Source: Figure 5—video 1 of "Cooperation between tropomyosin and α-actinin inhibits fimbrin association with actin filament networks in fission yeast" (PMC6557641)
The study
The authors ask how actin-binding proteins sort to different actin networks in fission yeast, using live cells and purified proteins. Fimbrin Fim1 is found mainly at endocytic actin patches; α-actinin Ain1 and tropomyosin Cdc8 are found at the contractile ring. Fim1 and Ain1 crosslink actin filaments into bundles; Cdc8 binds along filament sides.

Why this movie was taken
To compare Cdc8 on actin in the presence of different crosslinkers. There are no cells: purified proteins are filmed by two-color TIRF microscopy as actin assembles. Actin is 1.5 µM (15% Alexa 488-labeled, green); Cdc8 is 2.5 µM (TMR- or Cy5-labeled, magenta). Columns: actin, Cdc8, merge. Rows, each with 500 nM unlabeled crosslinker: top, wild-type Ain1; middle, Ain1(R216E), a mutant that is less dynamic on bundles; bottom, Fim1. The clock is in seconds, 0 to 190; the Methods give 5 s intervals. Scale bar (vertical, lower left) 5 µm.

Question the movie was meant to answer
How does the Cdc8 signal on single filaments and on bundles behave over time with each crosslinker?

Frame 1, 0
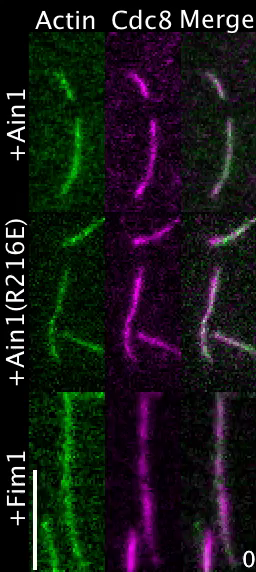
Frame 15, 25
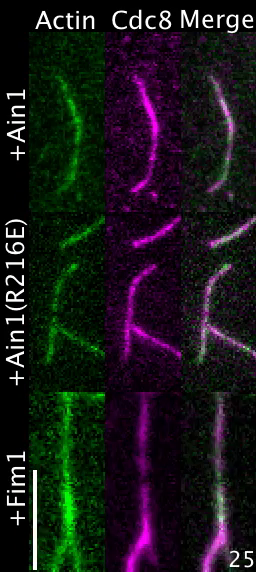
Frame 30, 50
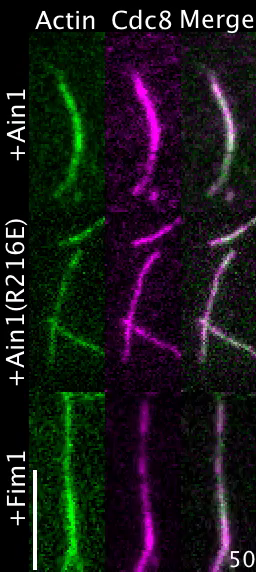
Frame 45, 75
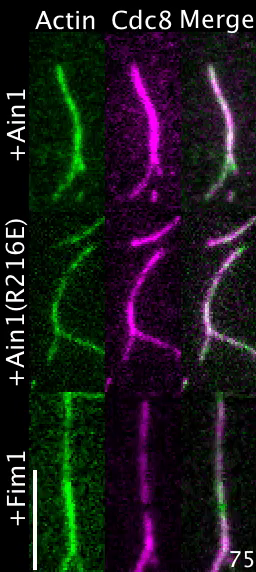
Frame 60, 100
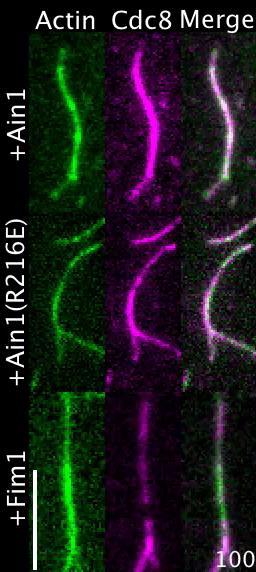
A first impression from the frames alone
The surviving Cdc8 near the fork may be the shorter filament's original cable, and the gap edge may mark where that cable ended. Frames: at 0-10 s the shorter filament has dense Cdc8 that stops short of its actin tip. When the gap opens at about 60-75 s, its fork-facing edge lies close to the same place along the filaments and then moves little through about 155 s, while actin across it stays bright. Inference: the shorter filament's growth after contact with Fim1 may never have been coated, and the partner's cable was stripped beside it, so the gap edge is an inherited cable end rather than a random break. The pattern would then combine removal from one filament with failure to load on the other. The location match is by eye and small drift is possible.

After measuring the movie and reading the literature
Tropomyosin gap border predates the gap
In the one fimbrin-made actin pair filmed here, one border of the tropomyosin gap was already there as a step in tropomyosin before the gap opened, roughly where the joining filament's own coat should have ended, although the brighter border beside it slowly retreated.

First, the limits. This is one bundle. Which filament carries the surviving Cdc8 cannot be decided without two dyes, and the one other suitable movie has too little Cdc8 to repeat the test. One of my own supports also weakened when rechecked, as described below.

Two actin filaments meet in the Fim1 reaction. The shorter one arrives with a dense Cdc8 coat ending 0.6-1.1 µm behind its growing tip in 3 of 3 frames. The first reader proposed that the later Cdc8 gap inherits this boundary.

That holds for one edge. After joining and before any gap, Cdc8 has a step at about row 108. When the gap opens at about 60 s, its fork-side border is this step, at a median of row 110-111 through 155 s in four versions of the fit. The shift is about 0.1-0.15 µm, at most 0.3 µm. Carrying the old coat end forward by tip growth predicts rows 103-122, which includes the step but does not pinpoint it. The step keeps most of its height to 155 s while the gap loses about nine tenths of its Cdc8, so it is not an old step fading in proportion. Unbundled Cdc8 keeps 82%, landmarks are stable and actin is steady, so bleaching and drift do not explain the gap.

The edge the eye follows is different. It is a brighter step that retreats about 0.55 µm toward the fork by 155 s and 0.7 µm by 185 s. Surviving Cdc8 is therefore also removed.

Did the loss equal one partner cable? Losses in the gap and at two places beside it agree at 120-150 s, but not earlier or later, and rows nearest the fork lose nothing consistent. The survivor is not shown to be the shorter filament's cable alone.

The bundled tip later grows about 4 µm. Actin rises in 10 of 10 windows; Cdc8 is lower 25-45 s later in 9 of 9 measurable windows, although 3 rose slightly just after arrival. Cdc8 gains in 14 of 14 windows in the Ain1 row and 6 of 6 in the R216E row. These are positions in one bundle each. Failure to load and immediate stripping would look alike.

The source paper shows this bundle in Fig. 5C but reports only mean Cdc8. The group's 2017 paper describes stripping from initial dissociation sites and two cables per filament. What may be new is a possible reason for where one border lies. Two-dye Cdc8 or labeled Fim1 would test it.

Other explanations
1. Spreading loss from an initial site (the published stripping picture). FOR: loss starts near row 98; the bright edge retreats toward the fork; losses at rows 112-130 trail and then exceed the gap's. AGAINST as the whole account: the faint step predates the gap and stays; rows 112-150, bundled by ~45 s, outlast rows 74-82, bundled at ~75 s. As sole cause 0.25; very probably contributes.
2. Same fraction lost everywhere, leaving any old step visible. AGAINST: fractions left at 130-150 s are 0.11, 0.37, 0.41, 0.86, and the step keeps its height to 155 s. Under 0.1.
3. Weak spot in the long filament's cable. AGAINST: its clear dips are at rows ~40 and ~70; rows 90-98 are a local maximum at 0-10 s. A slight dip at row 98 appears at 25-40 s, which could be early loss. 0.1.
4. Time since bundling alone. AGAINST: as in 1. Under 0.1.
5. Bleaching, drift, focus, display. AGAINST: unbundled Cdc8 keeps 0.82, landmarks are stable, actin is steady. Limit: some Cdc8 pixels near the fork are saturated, mostly early, so early fork-side signal and its loss may be underestimated; this also weakens the loss comparison. Under 0.05.
6. Two cables on the shorter filament, ending near rows 108 and 124. Compatible with the main reading and would explain two steps; untested. 0.4.

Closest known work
Nearest opened: PMC5404920 (Christensen 2017; passages; its figures not seen). SAME: Fim1 bundling removes Cdc8; kymographs show cables 'stripped' from initial dissociation sites; one filament carries two Cdc8 cables that load and spread separately; inhibited loading and active dissociation are posed as alternatives. LEFT AS NEW, from one bundle: one border of the gap is a step that predates it and fits the joining filament's coat end, and new growth inside the bundle shows no net Cdc8 gain.
PMC6557641 (source; opened): displacement as mean intensities only.
PMC6287813 (Tpm1.1 kymographs resolving both sides of a filament; not opened) and PMC11506546 (tropomyosin isoform clusters on single filaments; not opened): related cable boundaries.
Skau and Kovar 2010 (Fim1 prevents Cdc8 binding in bulk) is known only as cited in PMC5404920; not found by search.

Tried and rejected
Rejected: that the visible bright edge is stationary. Weakened on recheck: equal loss in the gap and beside it, true only at 120-150 s; and the narrow dead-reckoning match, now rows 103-122. Disfavoured as sole causes: random break, weak spot, time since bundling, proportional loss, bleaching, drift. Failed: replicate in the Fig. 8 video, Cdc8 too weak. Not used: actin-tip fits after about 155 s and the 500-a.u. threshold before 65 s, which sits at its search limit. Not possible: arc-length registration of the shorter leg, which leaves the crop.

